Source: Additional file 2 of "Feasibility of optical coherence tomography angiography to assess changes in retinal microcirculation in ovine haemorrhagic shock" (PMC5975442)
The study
The authors withdraw blood stepwise from five healthy, anaesthetised, ventilated sheep, then give fluid. They image the retina of one eye by OCT angiography and film the conjunctiva of the opposite eye, which received no pupil-dilating drops, for comparison.

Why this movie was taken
It is the representative conjunctival recording at baseline, before any blood withdrawal; companion files cover the later time points. It was filmed with a hand-held-type incident dark-field (IDF) video microscope (CytoCam). No dye or fluorescent marker is used: in this technique blood-filled vessels look dark on a bright background because haemoglobin absorbs the light. Single greyscale panel with black side bars; the first frame is mostly black with coloured blocks and shows no tissue. Original recordings were 5 s each; no clock or scale bar is visible in the frames supplied. The analysis in the study concerned small vessels (< 20 µm).

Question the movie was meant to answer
What do the conjunctival vessels look like at baseline, and how does blood move in vessels of different sizes?

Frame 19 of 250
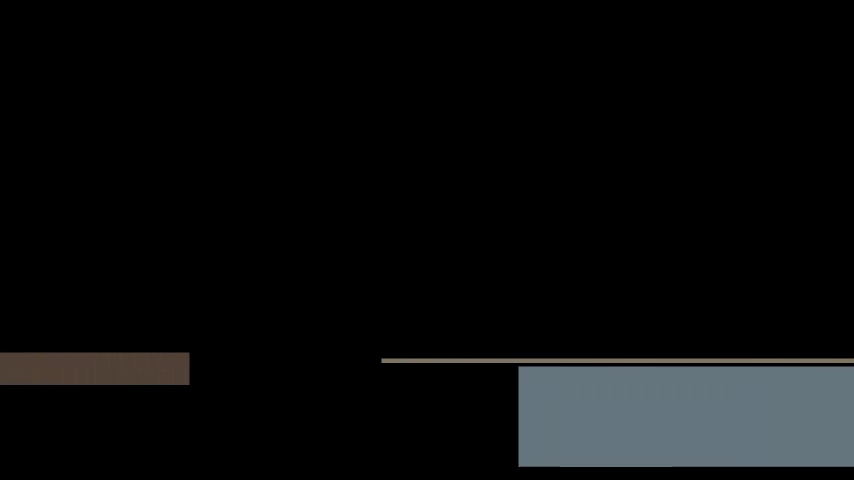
The bulbar conjunctiva is a thin, transparent mucous membrane over the white of the eye, and its microcirculation lies almost flat beneath the epithelium. Arterioles, wrapped in smooth muscle under sympathetic and local control, set how much blood enters; capillaries about as wide as a red cell exchange oxygen and solutes; venules collect the outflow at lower pressure and usually run wider and slower. Red cells carry the contrast here, because their haemoglobin absorbs the incident light, so a vessel shows only while it holds red cells, and an empty capillary or a plasma gap would vanish.

In haemorrhage, falling volume and sympathetic constriction would be expected to slow or stop flow in the smallest vessels, which is why the study concentrates on those below 20 µm. This recording is the reference for that comparison: an anaesthetised, ventilated sheep before any blood is withdrawn, when most small vessels should be filled and flowing continuously, though anaesthesia itself may alter vascular tone.

This opening frame is part of a title animation and shows no conjunctiva, vessel or red cell. The baseline state is therefore known only from the protocol, and vessel filling and flow remain to be seen.

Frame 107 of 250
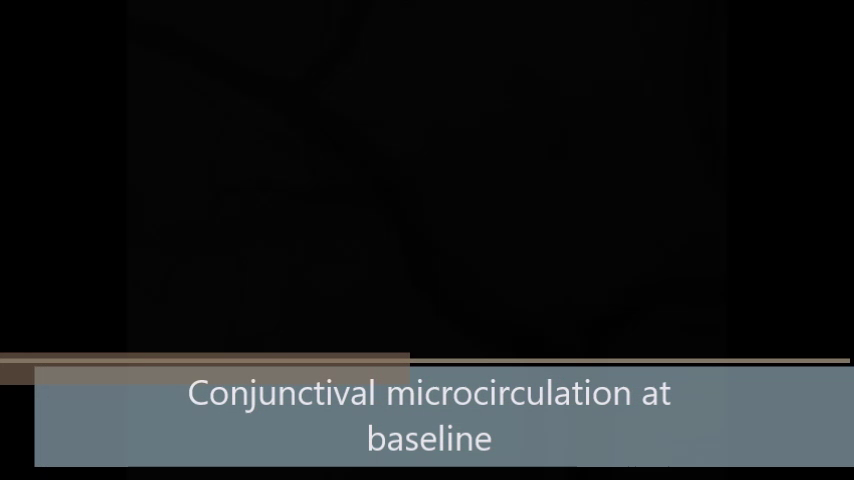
A broad vessel, filled with red cells, is the first part of the conjunctival bed to emerge: it crosses the membrane obliquely as a haemoglobin-dark trunk, and a second wide vessel meets it at a Y-shaped junction, with another branch faintly suggested farther along its course. A column dark along its whole visible length means the trunk holds blood throughout. Its width, relative to the faint branches beside it, suggests a collecting venule, but an arteriole would divide in the same Y shape, and only the direction of flow, toward or away from the junction, could settle this.

The tissue is only starting to fade in from the title, whose text confirms the baseline condition, so its dimness says nothing about perfusion, and capillaries that seem absent may simply be too faint to see yet. Red-cell movement cannot be judged.

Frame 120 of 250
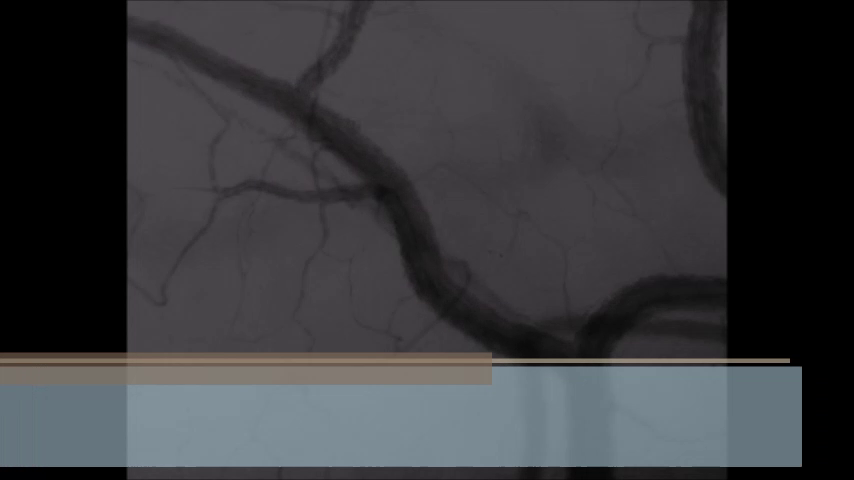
The conjunctival bed now shows its full hierarchy, and its vessels hold red cells down to the finest visible branches. The broad trunk receives or gives off a wide branch and, farther along, a thinner side vessel that splits into thread-like, winding microvessels, some probably capillaries. These seem to emerge only because the picture is fading in, so this is not capillary recruitment. Their filling fits a perfused baseline, but stationary red cells would look equally dark.

The trunk's width and the way finer vessels join it still favour a collecting venule. Lengthwise paler streaks inside the other wide vessels also fit venules, where inflows from different tributaries can run side by side with little mixing. Beside the curved wide vessel runs a narrower, paler one, possibly its paired arteriole: a thinner blood column absorbs less light, though a deeper position could also make it paler. Flow direction and speed remain unresolved.

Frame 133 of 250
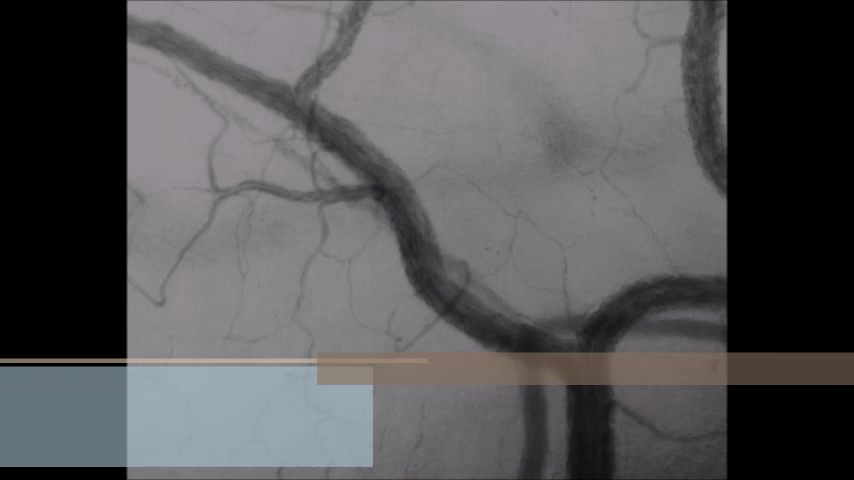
The conjunctiva shows no change in vessel calibre or layout over this interval; as the title withdraws and the fade-in continues, more of its drainage pattern becomes visible. The oblique trunk and the curved wide vessel meet in one broad stem, which strengthens the case that they are collecting venules, though flow direction is still unproven. The paler, narrower companion appears to cross behind this confluence without joining it, then runs alongside the stem. This suggests a separate vessel, probably the paired arteriole.

The wide vessels' red-cell columns look mottled, and the texture differs between successive frames, as expected if blood is moving, but no feature can be followed far enough to give speed or direction, and compression could add to the mottling. Some of the finest vessels appear as dotted lines, probably single red cells or short trains separated by plasma, which would be normal in capillaries and not evidence of stopped flow.

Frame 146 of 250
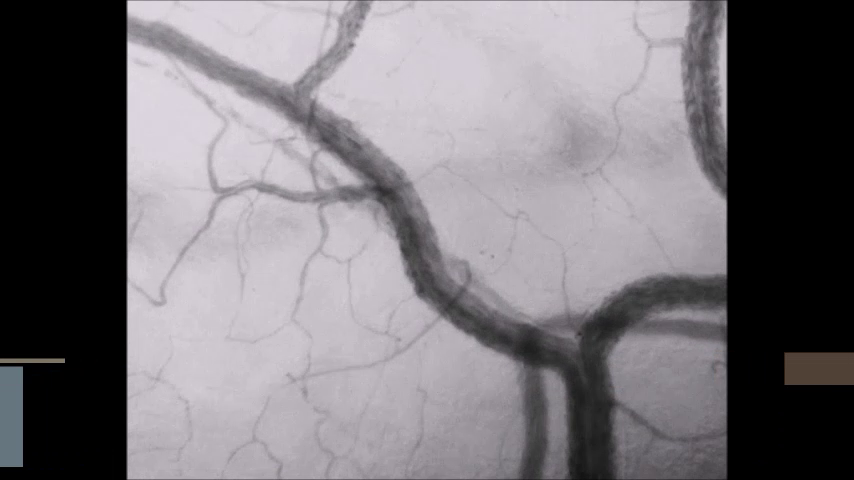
Red cells are moving through the smallest conjunctival vessels, and their supply is uneven from moment to moment. A very thin looped capillary descends from the side branch to a transverse capillary, and its last stretch holds a faint red-cell line that thins for a single frame at a time. It thins again at the end of the interval, just as the stretch above it becomes unusually dark. A short train of red cells followed or preceded by plasma would explain this, since the vessel walls themselves are invisible here, so a faded segment need not have closed. The thicker neighbour descending from the same side branch stays filled along its whole length, so the unevenness belongs to the finest paths and not to the branch that feeds or drains them. Pale patches also come and go in the larger side branch. Direction and speed still cannot be followed.

The retreating title uncovers a capillary network that was already there. A fine vessel reaches it after crossing the trunk, seemingly from the paler companion's bend, which would suit an arteriole feeding capillaries, though overlap could mimic that connection. The wide vessels keep their calibre, and their changing granular texture probably reflects moving, unevenly packed red cells.

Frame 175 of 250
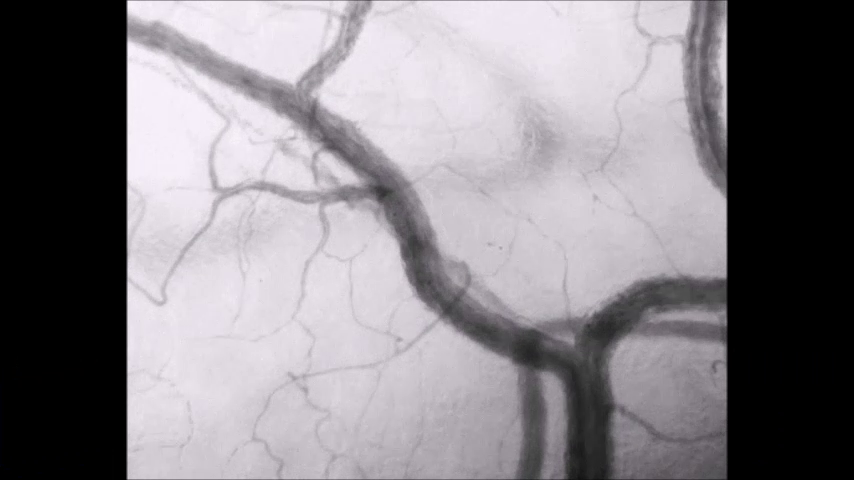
Red cells return at once to the microvessel that had looked empty, so the earlier gap was only momentary. In the thin looped capillary, the last stretch before the transverse capillary is drawn again within a frame or two, stays faint but present, almost vanishes once more near 171–172 while the stretch above it darkens, and is back by 173, without the path changing. The beaded capillary of the lower network keeps rearranging its dark dots. Alternating red-cell trains and plasma gaps explain this best, although very faint threads are also sensitive to small focus changes. The thicker descending neighbour stays filled throughout. With no single train traceable, direction and speed remain open.

The wide vessels stay full and keep their calibre, so there is no sign of a change in tone. The large vessel at the tissue edge changes texture repeatedly: it is smoothly streaked near 153, granular near 159, streaked again by 164 and granular again near 172, and the curved vessel changes with it. Red-cell clumps would show as grain when flow is slower and smear into lengthwise streaks when it is faster, so flow in these two vessels may be varying together. A diffuse shadow shifts while the vessels stay nearly still; it may lie in deeper tissue over which the loose conjunctiva slides, or in the fluid film above, and it is not a vascular change.

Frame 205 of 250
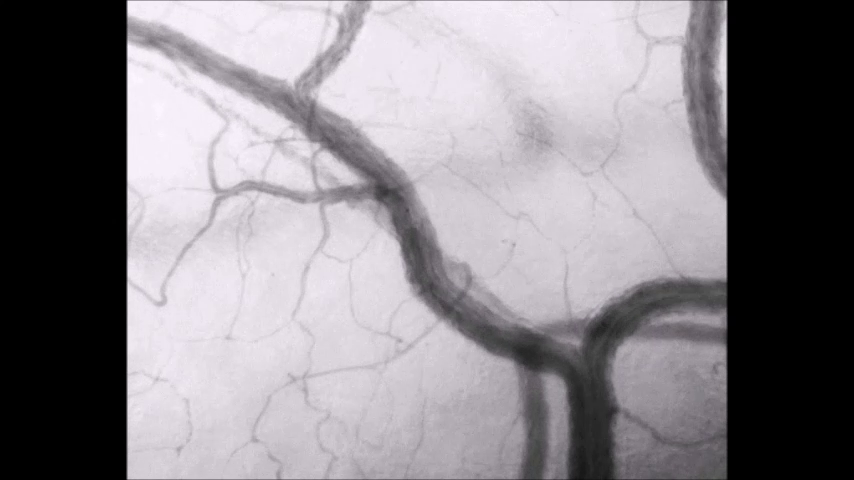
The conjunctival bed keeps its baseline pattern: continuously filled large vessels and intermittent red-cell traffic in the finest ones. Above the confluence, a capillary side limb appears as a thin line forming a Y with its neighbour, fades within a few frames, then partly returns as faint beads. Elsewhere, a broken thread near the curved vessel is redrawn along the same path. Such brief, local changes fit uneven delivery of red cells to fine branches rather than lasting closure, though slight focus shifts could mimic the faintest ones.

The curved vessel and the large edge vessel alternate together between granular and smoothly streaked, without changing calibre: granular near 178, smooth near 183, granular from about 188 to 194 and smooth again by 203. The smooth phases now recur roughly every 19–20 frames, while the plain tissue around them and the trunk show no such rhythm. A pulse of faster flow could smear the red-cell clumps each time, and the heartbeat is the likely source, though small tissue movements with each pulse could also alter the focus. The curved vessel's streaks bend into the common stem, where a pale line intermittently continues from the junction's apex. Two converging streams would leave such a cell-poor seam, strengthening the venular reading and suggesting flow into the stem. Direction remains inferred, because no red-cell group can be tracked.

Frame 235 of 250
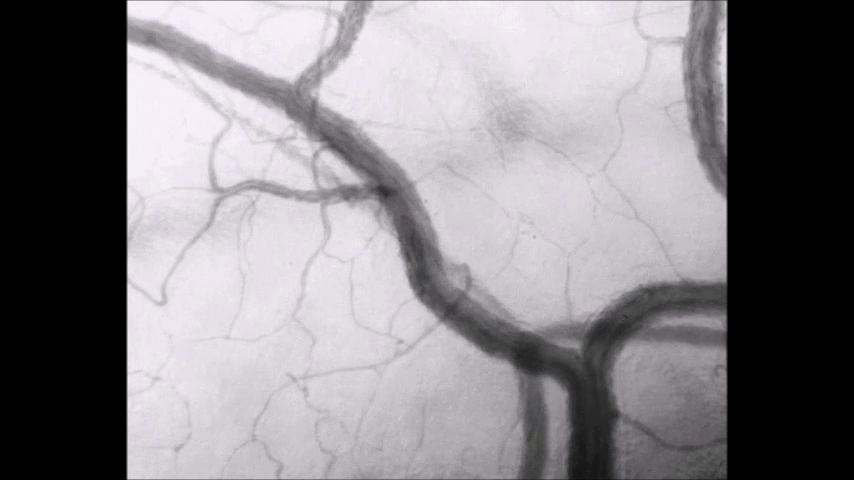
Two wide vessels change their red-cell texture in step, repeatedly. The curved vessel and the large edge vessel run from smooth to granular near 208–214, smooth near 219–224, granular near 226–231 and smooth again by 235, while staying full at constant calibre. The tissue around the confluence moves slightly at a similar rhythm, but its own fine texture does not pulse and neither does the trunk's. This suggests pulsatile flow in these two vessels, with red-cell clumps visible in the slower phase and smeared in the faster one. A focus shift as the tissue moves with each beat is the main alternative. The narrower, paler companion never turns granular, which would suit steadier or faster arteriolar flow, though its low contrast could hide grain.

The capillary bed keeps receiving red cells unevenly along fixed paths, and no capillary shows lasting closure. Above the confluence, the limb of the small Y that comes from the trunk side breaks from its stem near 223–225, then rejoins it, while the fainter limb comes and goes and is drawn again at the end. Nearby, a short side loop that was mostly dots becomes a nearly continuous line reconnecting with the longer thread toward the curved vessel. Trains of red cells and plasma gaps would produce this without any change in tone, though focus could alter such faint lines. Two dark dots drift together across a capillary and on over the tissue between, so they are probably surface material, not red cells. Direction and speed remain unmeasured.

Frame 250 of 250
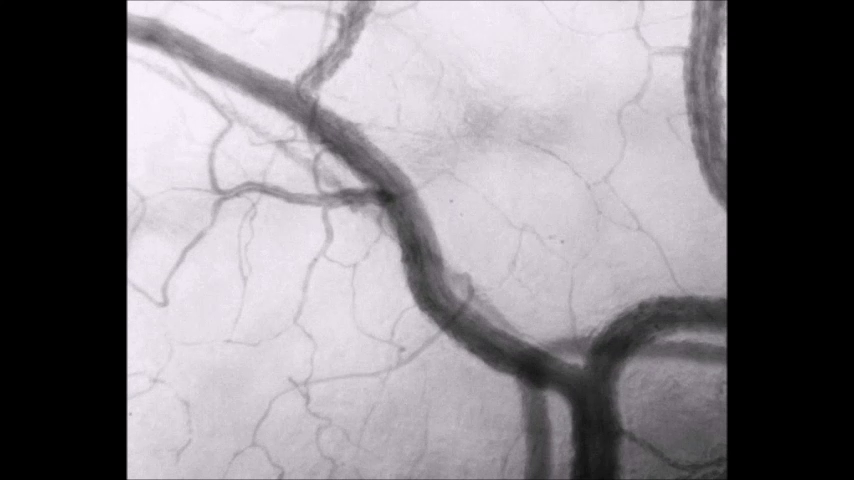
The conjunctival bed ends the recording still perfused: the wide vessels hold continuous red-cell columns, while the finest ones carry an intermittent supply. Above the confluence, the Y's stem stays filled, but its limbs break and rejoin from frame to frame. The limb from the trunk side separates from the stem at 236 and again at 247, and is continuous again by the next frame or two; the fainter limb is beaded at some of these moments and absent at others. Part of the first limb looks especially dark around 239–245 because the drifting dots pass over it, so that darkening is not a red-cell train. The limbs do not clearly take turns. Brief, reversible gaps like these fit passing plasma better than closure, though focus could contribute. The curved and edge vessels become granular once more near 244–247, continuing their rhythm.

The slow shift of the tissue now speeds up. From about 244 the confluence, curved vessel, pale companion and nearby capillaries move together, by roughly a third of the trunk's width, while the side branch on the far side of the trunk moves only slightly. Such unequal movement means the loose conjunctiva is stretching as well as sliding over the globe, and no matching calibre change accompanies it. The dark dots keep their own drift across the capillaries, supporting surface material.

This baseline therefore shows filled vessels and no lasting capillary dropout. Venular drainage remains an inference from architecture, with flow direction and speed unresolved.

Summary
The sheep conjunctiva routes blood from arterioles through narrow capillaries into venules. Haemoglobin makes red cells visible, while vessel walls and plasma gaps stay unseen. The title card shows no tissue. By frame 120 the fade-in shows a branching bed, and soon after 146 the network is fully exposed; this is not capillary recruitment. The oblique trunk and curved vessel, probably venules, join in a common stem and stay filled at steady calibre. A narrower, paler companion, probably the arteriole, passes behind their confluence.

Between 133 and 250 the finest vessels fade, bead and redraw along fixed paths. The gaps are very short, usually a frame or two: a thin looped capillary below the side branch thins at 146 and at 171–172 and refills at once, while its thicker neighbour stays filled. The limbs of the small Y above the confluence behave similarly during 175–250. Passing red-cell trains and plasma gaps explain this best, though focus may contribute. From about 147 the curved vessel and the large edge vessel alternate together between granular and streaked roughly every 19 frames, which suggests pulsatile flow. The tissue around the confluence creeps from about 173 and shifts faster after 244, stretching as the loose membrane slides over the globe.

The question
The movie answers this partly. Baseline architecture is clear in frames 146–250: wide vessels hold continuous red-cell columns at stable calibre, and fine vessels form a branching network without lasting dropout. Movement differs with vessel size in kind: brief gaps in the finest vessels, unbroken but changing texture in the wide ones. No red-cell group can be followed here, in capillaries or wide vessels, so direction and speed remain unresolved. In the authors' companion recording during shock, from a different field, red-cell trains can be followed along some small vessels from frame to frame. Baseline cells therefore probably move too far between frames to be matched, although fainter or denser trains could also hide them. Without a scale bar, the vessels under 20 µm cannot be identified by measurement.

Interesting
1. The curved and edge vessels turn granular and then streaked in step (147–250), while the trunk and the plain tissue do not. If the tissue frames span the stated five seconds, the cycle lasts about 0.65 s, or roughly 90 per minute. Comparable anaesthetised sheep had baseline heart rates of 72 ± 9 per minute [PMC5116019], so a cardiac pulse reaching these vessels is plausible but not proven. Confidence is moderate for the rhythm and low for its cause, because tissue movement shares the rhythm and could change focus. A simultaneous electrocardiogram and a faster camera would test it.

2. A fine vessel crosses the trunk near the companion's bend and reaches the capillary network (146–250). It may be an arteriolar feed, with the wide vessels draining the same tissue. Confidence is low to moderate, because overlap can mimic a connection. Focus stepping, plus tracking of flow direction, would test it.

3. A pale line runs intermittently into the stem from the junction, clearest from about 148 to 210 and weak near the end. It could be a cell-poor layer between two venous streams that mix little. Confidence is low, because a surface reflection or an uneven red-cell column could mimic it. High-speed recording should show it following the flow boundary, and briefly occluding one tributary should displace it.

